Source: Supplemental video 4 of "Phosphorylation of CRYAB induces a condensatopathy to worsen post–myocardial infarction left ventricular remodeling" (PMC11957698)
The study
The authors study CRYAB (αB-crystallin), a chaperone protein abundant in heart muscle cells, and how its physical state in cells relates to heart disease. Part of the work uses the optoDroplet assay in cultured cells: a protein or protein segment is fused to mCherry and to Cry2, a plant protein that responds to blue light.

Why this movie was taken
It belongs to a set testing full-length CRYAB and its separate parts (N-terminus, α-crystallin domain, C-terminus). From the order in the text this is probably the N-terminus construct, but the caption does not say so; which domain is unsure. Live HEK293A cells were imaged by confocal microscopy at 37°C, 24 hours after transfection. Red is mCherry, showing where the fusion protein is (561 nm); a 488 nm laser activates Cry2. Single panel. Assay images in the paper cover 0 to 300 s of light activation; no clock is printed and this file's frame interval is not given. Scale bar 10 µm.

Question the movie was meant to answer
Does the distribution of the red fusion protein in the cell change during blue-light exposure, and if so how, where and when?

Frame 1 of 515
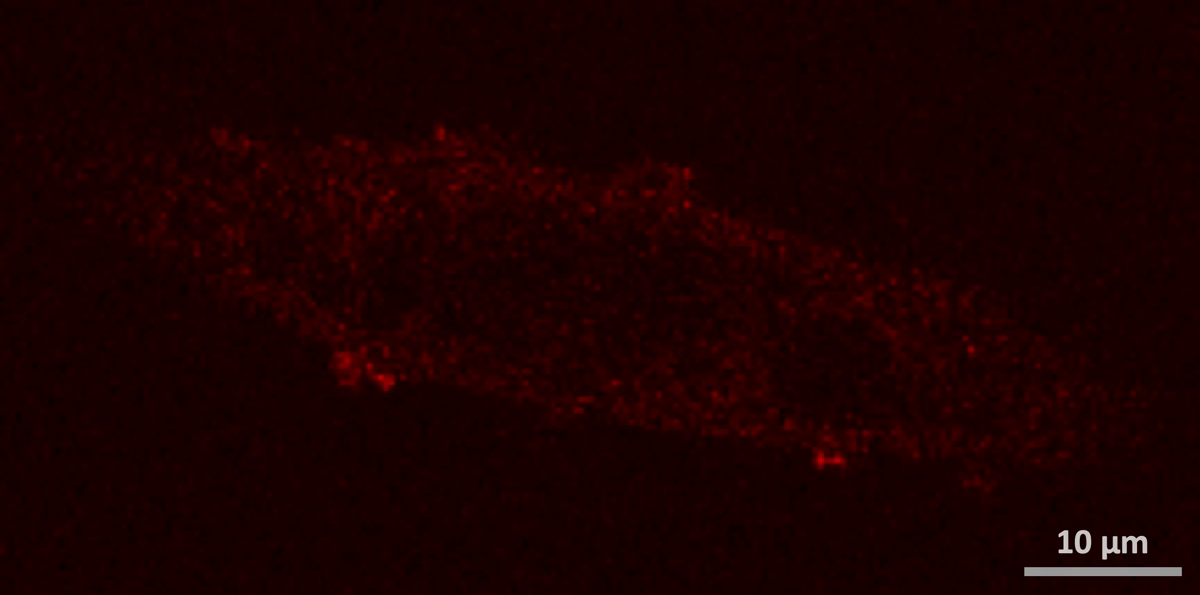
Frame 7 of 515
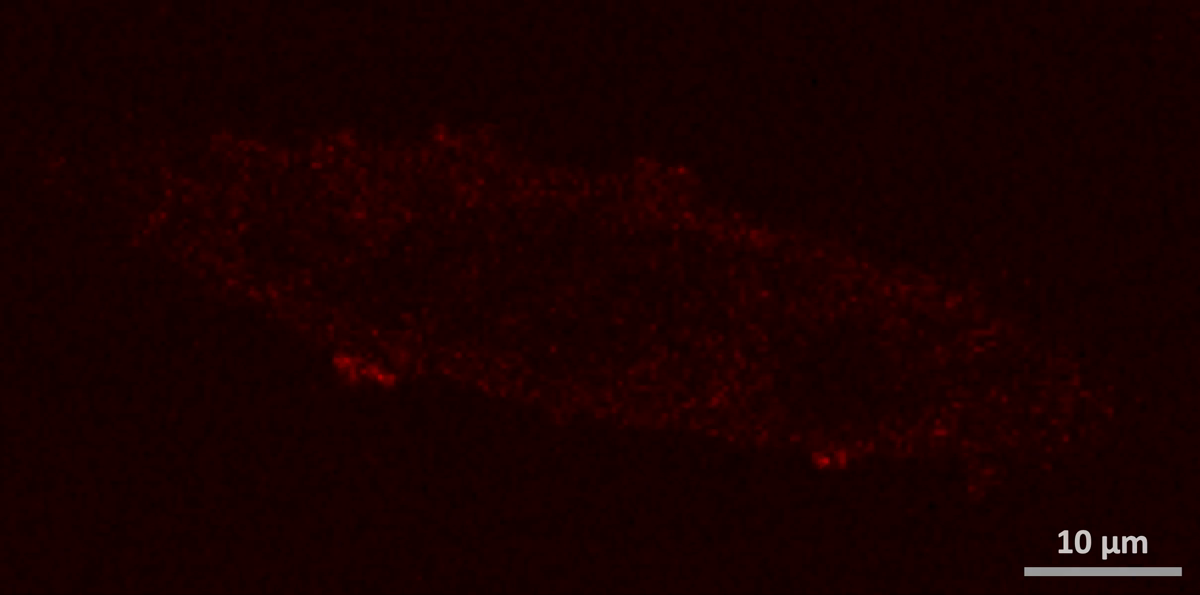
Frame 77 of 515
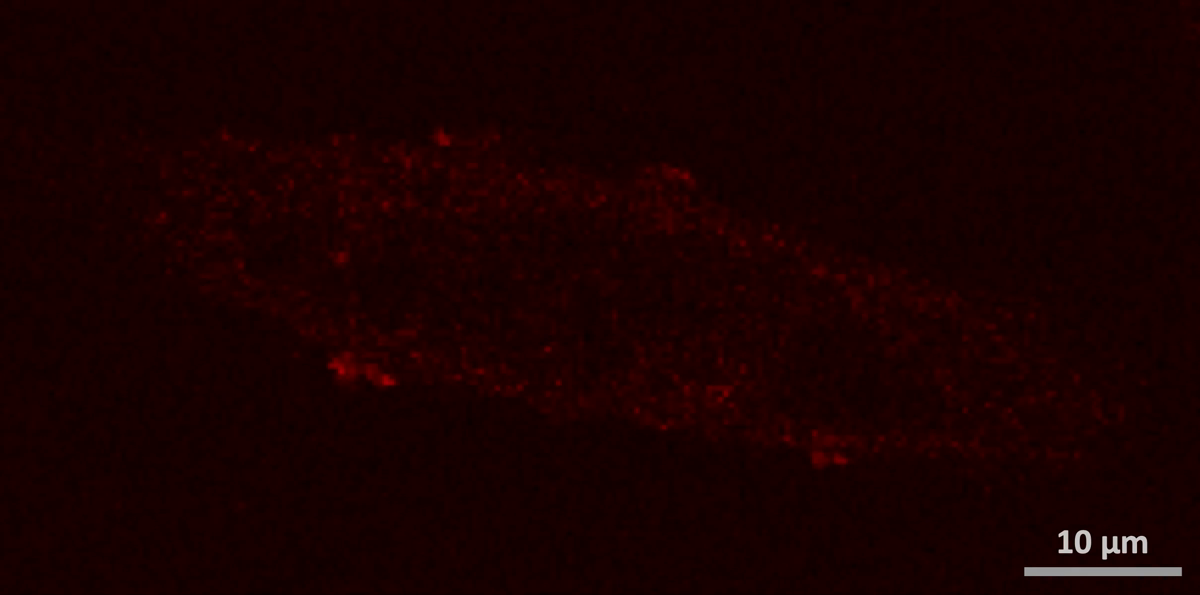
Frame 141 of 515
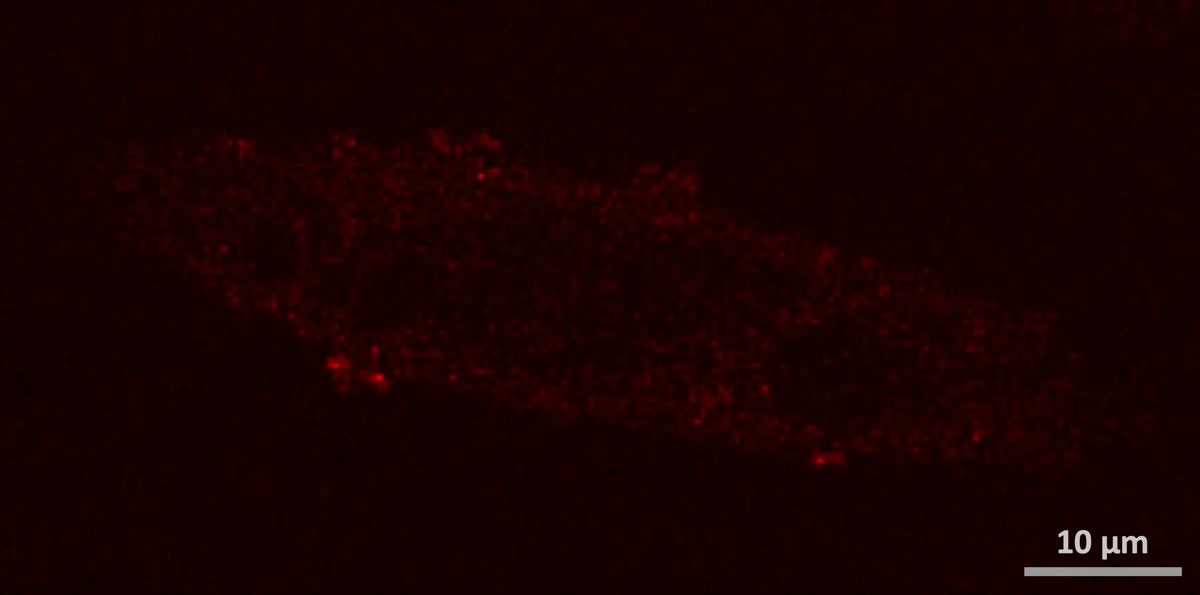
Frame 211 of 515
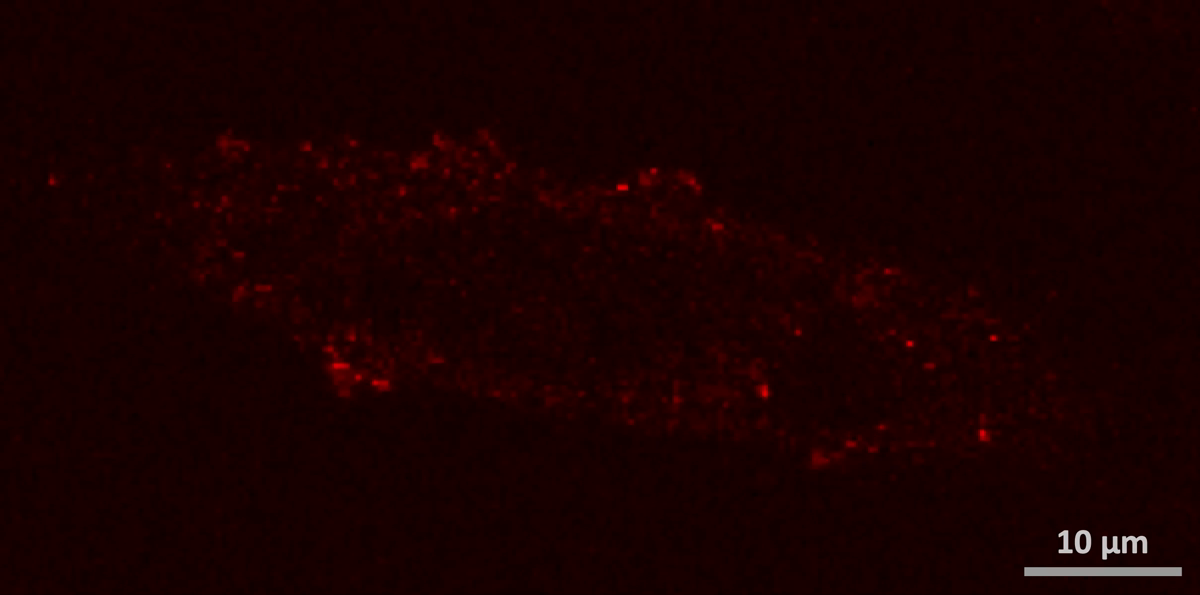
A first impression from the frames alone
Visible clustering starts only after a long lag, although Cry2 oligomerises within seconds. Seen: through frame 143 the fusion is dispersed grain, and compact puncta become repeated only from about frame 158-172, roughly a third of the way through the movie. Established: Cry2 self-associates within seconds of blue light. Inference: if light is on from the start, a slow step after Cry2 activation controls the onset. It could be nucleation near threshold, slow rearrangement of CRYAB oligomers, exchange with untagged CRYAB or client proteins, or a secondary stress response to illumination. My notes report different onsets in companion movies, which argues against one shared late light onset. Low expression in this dim cell is the simplest explanation. The construct is not confirmed and seconds are not known.

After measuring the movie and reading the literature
Light-driven protein clusters appear after a delay
In this one dim cell the light-sensitive N-terminal piece of CRYAB shows no bright clusters for about the first minute and then clusters steadily, but 4 of 5 responding cells, including the standard positive control, also start late, and part of the apparent delay is a detection limit.

The tests that would decide the cause (488 nm onset in the metadata, lag against expression and light dose in many cells) cannot be run here.

The movie shows one HEK293A cell expressing a Cry2-mCherry fusion under blue light. Supplementary Fig. S5 contains this same cell, labelled CRYAB-N, which settles the construct.

The delay is in the pixels. The file holds 72 distinct images, each shown about seven times. Fine-scale contrast is flat until about image 18, then doubles; the fitted onset, 17.7 +/- 0.7, survives removal of the bright edge blebs and splitting of the cell. Compact puncta repeat from images 22-24, video frames 155-174. Bleaching and saturation do not explain it.

The figure supplies a clock: spots read off its panels pick out image 27 for 100 s, 50 for 200 s and 71 for 300 s. Visible onset is therefore about a minute in. Time zero lies near the start of the movie, but the 0 s panel could not be matched, and the C-terminus clock differs by about eight images. A late light switch is unlikely, not excluded.

Part of the lag is a detection limit. Synthetic puncta that start growing at image 12 read as starting at 17, and a slow ramp from image 1 reads as 18.6. The real curve bends more sharply than the ramp, so I favour a true lag of perhaps 30-50 s.

The lag is not peculiar to the N-terminus. Four of five responding cells start flat (N, C, FUS-N, ACD). The fifth, full-length CRYAB with puncta at baseline, rises almost at once, and Cry2 alone does not respond. That the FUS-N control lags argues against CRYAB oligomer chemistry as the main cause, though N is later than FUS-N. The premise that clustering should follow in seconds is weak: published half-times for two CRY2 variants are 56 and 148 s and clustering depends on concentration, although another variant clusters after a single pulse.

The simplest account is slow optoDroplet assembly plus a detection floor. That low expression sets the lag is untested. The dimmer half of the ACD cell does start later, but across the five cells displayed brightness does not order the onsets: full-length CRYAB is dimmest and earliest. Display scaling is unknown and there is one cell per construct.

The paper shows the delay in S5 but compares only 0 and 300 s and does not report onset in the passages read. What is new is only a set of onset times, one cell each. Interest is low.

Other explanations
(1) Detection floor alone, growth ramping from t=0: 0.20. For: a synthetic ramp from raw 1 reads as onset 18.6. Against: the real curve is flatter to raw 20 and steeper by raw 30, and the cleaner FUS-N movie also lags.
(2) Late 488 nm onset inside the movie: 0.07. Metadata test cannot be run. Against: panels labelled 'after light activation' match movie images with t=0 extrapolating near the start (N: raw +4 to +5; C: 100 s = raw 23, 200 s = raw 49, so raw -3), no intensity step near onset, and onsets differ between movies. In 5 of 5 responding movies signal drops once, after the first image (N 15.8 to 12.0, C 17.0 to 13.6, FUS-N 16.4 to 13.4, ACD 40.7 to 35.2, WT 12.7 to 11.5), but not in the Cry2-alone movie (20.7 to 20.7); whether this marks light onset is a guess. The N and C clocks disagree by about 8 images, so frame spacing is not exactly known.
(3) A CRYAB-specific slow step (oligomer rearrangement, exchange with untagged CRYAB, clients): 0.06 as main cause. Against: FUS-N lags too, and the C piece (Fig. 2F) is as late as N. For: N is later than FUS-N.
(4) Secondary light stress: 0.02. Cry2 alone forms no puncta in 1 of 1 movie; stress itself was not measured.

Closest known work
Nearest opened: PMC5601944 (passages). Same: mCherry-CRY2 clustering under blue light, concentration dependent, with half-times of 56 s for CRY2(E490G) and 148 s for CRY2(delta490-498), which weakens the premise that clustering must follow within seconds. Differs: membrane-recruited or membrane-tethered CRY2 variants, no IDR. Against this reading: the same paper has CRY2high aggregating after one 100 ms pulse, and I did not see a wild-type half-time. Left as new: only the onset times of these CRYAB segments.
PMC11957698 (source, opened): same cells; panels imply the delay, no kinetics.
PMC13604679 (opened by keyword): Sgs1 N-terminus optoDroplet in HEK293 with FUS and Cry2 controls; states expression level was not addressed; no lag in the passages returned.
Shin et al. 2017 (original optoDroplet): slow onset near threshold is recalled from memory; the id tried was not in the open collection, so it is a lead, not a test.
PMC10427612 and PMC13159163: abstract openings only; pre-condensation clusters and nucleation rates in other systems.

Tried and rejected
Late light switch (no later intensity step; figure clock; not settled without metadata). Bleaching and saturation. Repeated video frames: deduplicated to 72 raw images. Edge blebs driving the metric: removed, onset unchanged. A first synthetic test had too little amplitude and was replaced by an amplitude-matched one. Matching the 0 s panel failed. The Cry2-alone fit returns a nominal onset (raw 9 +/- 2.5), but SD changes by only about 0.2-0.3 with no spots, so it is treated as no response. Displayed brightness as a predictor of lag across cells: it does not order the 5 onsets.

